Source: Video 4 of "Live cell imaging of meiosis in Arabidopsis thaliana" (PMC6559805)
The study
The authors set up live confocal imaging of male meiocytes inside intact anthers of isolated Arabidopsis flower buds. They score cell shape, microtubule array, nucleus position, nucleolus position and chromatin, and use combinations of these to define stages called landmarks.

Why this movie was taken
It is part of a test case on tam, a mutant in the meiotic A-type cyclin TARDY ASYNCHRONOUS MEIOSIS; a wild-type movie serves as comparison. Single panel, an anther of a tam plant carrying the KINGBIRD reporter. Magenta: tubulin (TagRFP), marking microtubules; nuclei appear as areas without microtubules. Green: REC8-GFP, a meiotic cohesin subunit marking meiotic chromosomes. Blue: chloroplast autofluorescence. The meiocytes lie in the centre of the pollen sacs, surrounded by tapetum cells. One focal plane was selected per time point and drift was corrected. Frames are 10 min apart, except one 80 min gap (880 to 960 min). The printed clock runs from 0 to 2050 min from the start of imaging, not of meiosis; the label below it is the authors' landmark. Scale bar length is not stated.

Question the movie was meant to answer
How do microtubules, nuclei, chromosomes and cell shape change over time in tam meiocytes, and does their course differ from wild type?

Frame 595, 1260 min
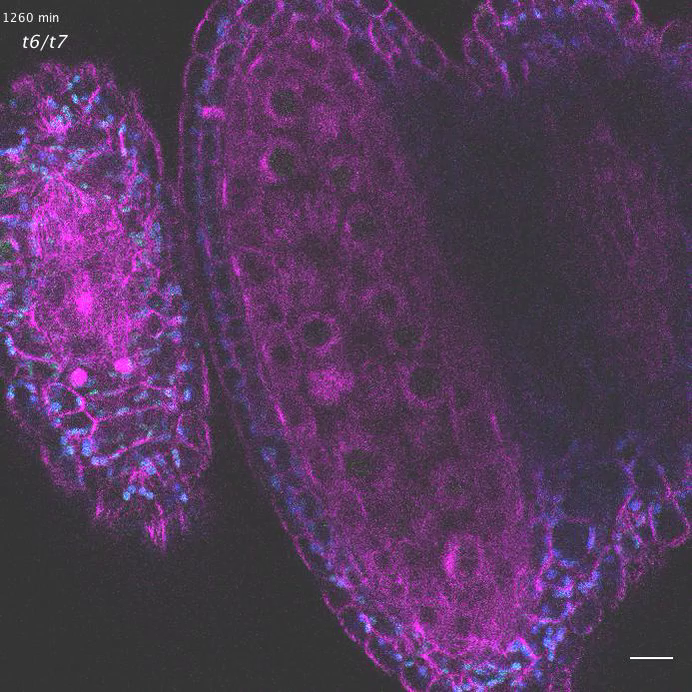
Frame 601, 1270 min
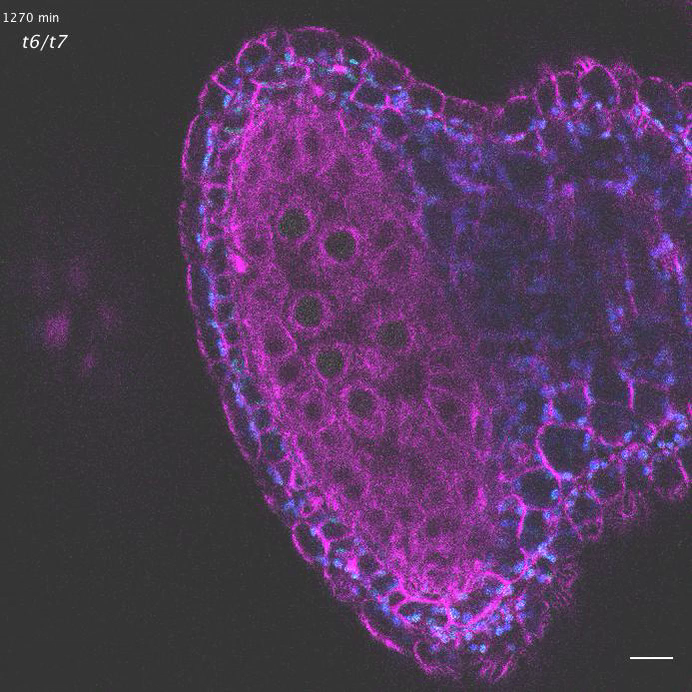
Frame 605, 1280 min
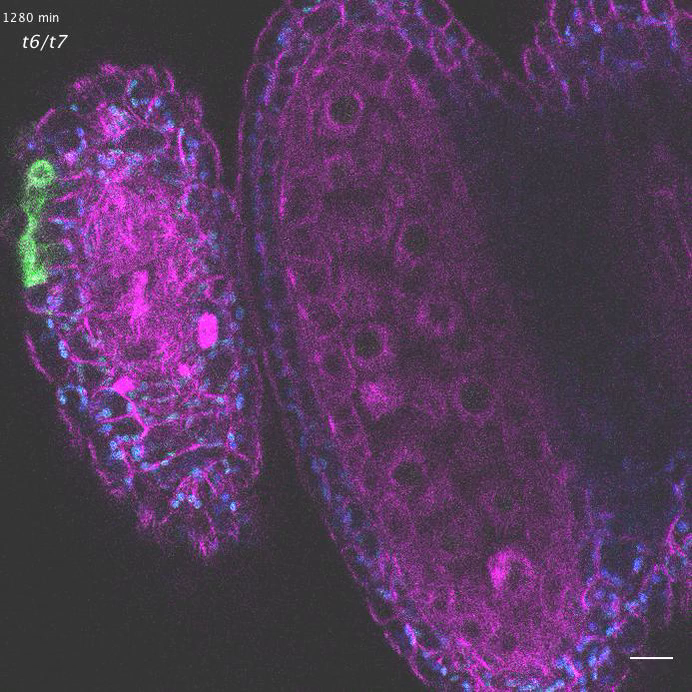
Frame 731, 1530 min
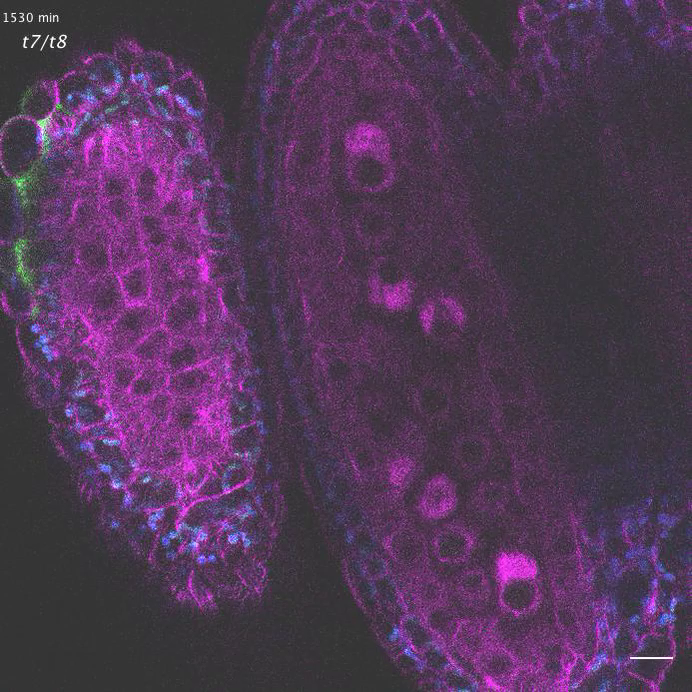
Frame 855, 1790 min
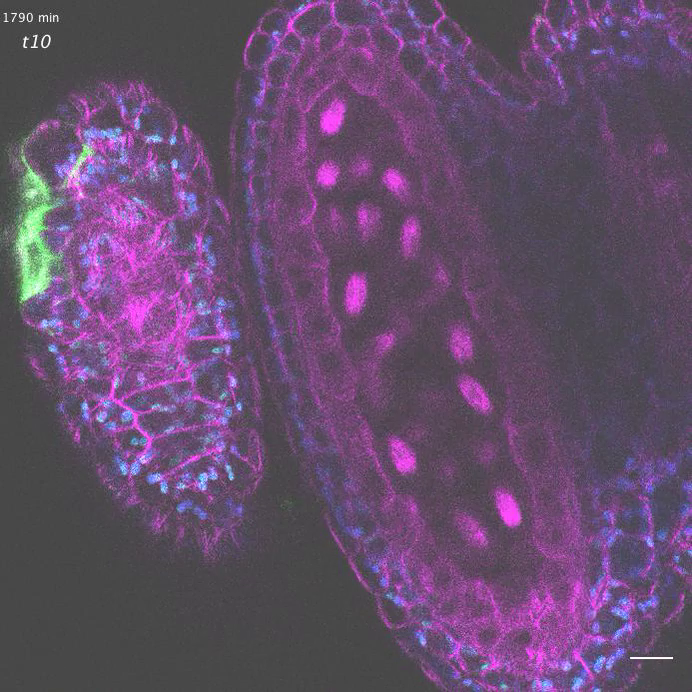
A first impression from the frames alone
Dense tubulin masses persist for hours beside meiocyte nuclei that still look intact. Seen: the basal cell's nucleus is fully ringed at 1250 min, carries a cap at 1280 min and a block-like mass from about 1420 to 1650 min, while its dark round nucleus stays outlined. Other meiocytes acquire masses at different times and neighbours stay thinly ringed. Established: plant meiocytes normally build spindles around envelope breakdown. Inference: the switch that makes microtubules mitosis-like has come loose from the switch that opens the nucleus, as if the cytoplasm reaches partial CDK activity first. The notes report that wild type lacks these masses and a companion tam movie has them, so their existence is probably not new. Their long stability and cell-to-cell onset still lack an explanation.

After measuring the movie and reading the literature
Microtubule clumps form hours before the nucleus opens
In a plant mutant lacking the meiotic cyclin TAM, about half of the pollen mother cells in view build a dense clump of microtubules beside a nucleus that still looks closed, and one was followed for about seven hours; the source paper already describes, draws and times this.

In wild-type Arabidopsis male meiocytes, late-prophase microtubules form a thin ring round the nucleus; when the envelope opens the ring collapses and a spindle forms around the chromosomes. The question was whether meiocytes lacking the cyclin TAM build dense microtubule masses long before that.

The main limits come first. There is no envelope marker, no volume and no kinase reporter, so a closed nucleus is judged by its exclusion of tubulin, and the cause cannot be tested.

Within those limits the observation stands. Six of about fourteen in-plane meiocytes of the large anther show a mass and a dark round nucleus in the same frame; a seventh is ambiguous, and about seven keep thin rings. The basal cell, the only one timed throughout, goes from a plain ring at 1250 min to a cap at 1300 and a block from about 1420, with its nuclear ring still closed at 1730. The mass is not constant: it grows from about 2.5 to 7 times the sac level and then falls to 4.2. Nuclear tubulin stays at 0.18-0.39 of the ring in valid frames to 1710 and is 0.44 at 1730.

The other tam movie repeats it in 3 of about 7 clear cells. In its arrowed cell, exclusion holds at 0.17-0.23 until the ratio jumps to 0.83, so the measure does detect opening; a spindle then sits at the nuclear site. Wild type has no such cell among about 12 in video 3 and 11 in video 2, and the detector that finds nothing comparable there does find wild-type spindles. The two genotypes carry different tubulin reporters, a small weakness.

So array formation is uncoupled from nuclear opening in the counted cells. That cytoplasmic CDK activity rises first is not shown. The authors suggest roughly the reverse, that very low kinase activity lets microtubules self-organise; that too is unproven.

None of this is new. The source paper draws the structures (Figures 3 and 8), plots their duration with a median near 390 min (Figure 9), and reports that 45.8% of cells form them, mixed with others in one anther, for unclear reasons. My count and the basal cell's duration agree with it. A related case is ectopic wall-like material in cycb3;1 meiocytes.

What remains is small. In one measured video 5 cell the mass halves in area while the nucleus is still closed, and the basal mass declines likewise, whereas tip and mid masses do not. This is a hint in two cells, not a finding.

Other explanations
1. Perinuclear array cut obliquely: may explain the patch that never shows a nucleus and the 7th cell, both left out of the count; it does not explain mass and full nuclear ring in one plane over dozens of time points. 0.03.
2. Mass belongs to an overlapping cell: basal mass and ring share one outline and move together, and the video 5 cell ends as a spindle at that nucleus; no volume to exclude it for all 6 cells. 0.03.
3. Envelope already open: tubulin stays out of the nucleus (0.18-0.39 in the basal cell; 0.17-0.23 in video 5), and in video 5 the ratio jumps to 0.83 at frame 220 when it opens, which shows that the measure can detect opening. A small-molecule leak is not excluded. 0.04.
4. Display or saturation artefact: masses predate the display change. <0.01.
5. Partial cytoplasmic CDK activity first: not separable from loss of CDK restraint here. 0.15.
6. Reporter or imaging effect: tam carries TagRFP:TUA5 by transformation, wild-type KINGBIRD carries TUB4 by crossing, so the control is not fully matched. 0.07.

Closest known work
Nearest: PMC6559805 (opened; source paper). Same movie, same structures before envelope breakdown, same persistence, same mixed populations. Left over: rough onset times cell by cell, and shrinkage of a mass while the nuclear ring is still closed.
PMC3649987 (opened, passages): cycb3;1 and cycb3;1 sds meiocytes make ectopic cell-wall-like structures from prophase I on. Same theme of meiotic cyclins suppressing unscheduled division-like events; wall material, not tubulin masses, and other cyclins.
PMC4234643 (opened by keyword only) and PMC2887465 (opened by keyword only): tam chromosome and transition defects by abstract; the tubulin or spindle keywords matched only reference lists.
PMC11074315 (not opened; abstract hit): alpha-Aurora and MAP65-3 at mitotic phragmoplasts.

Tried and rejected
A check nucleus finder (window too short) replaced by a check, where frames 691 and 821 still failed. A check wild-type detector invalid after frame 801 (contaminated background box), replaced by a check with wild-type spindles as positive control. REC8-GFP could not mark the tam nucleus: about 1-7 counts above background. Early shrinkage of masses as a general rule: rejected, since tip and mid masses did not shrink with the basal one. Searches for follow-up work on tam masses found none in open PMC, matching titles and abstracts only. Video 1 (metaphase I, REC8 only) was not opened.

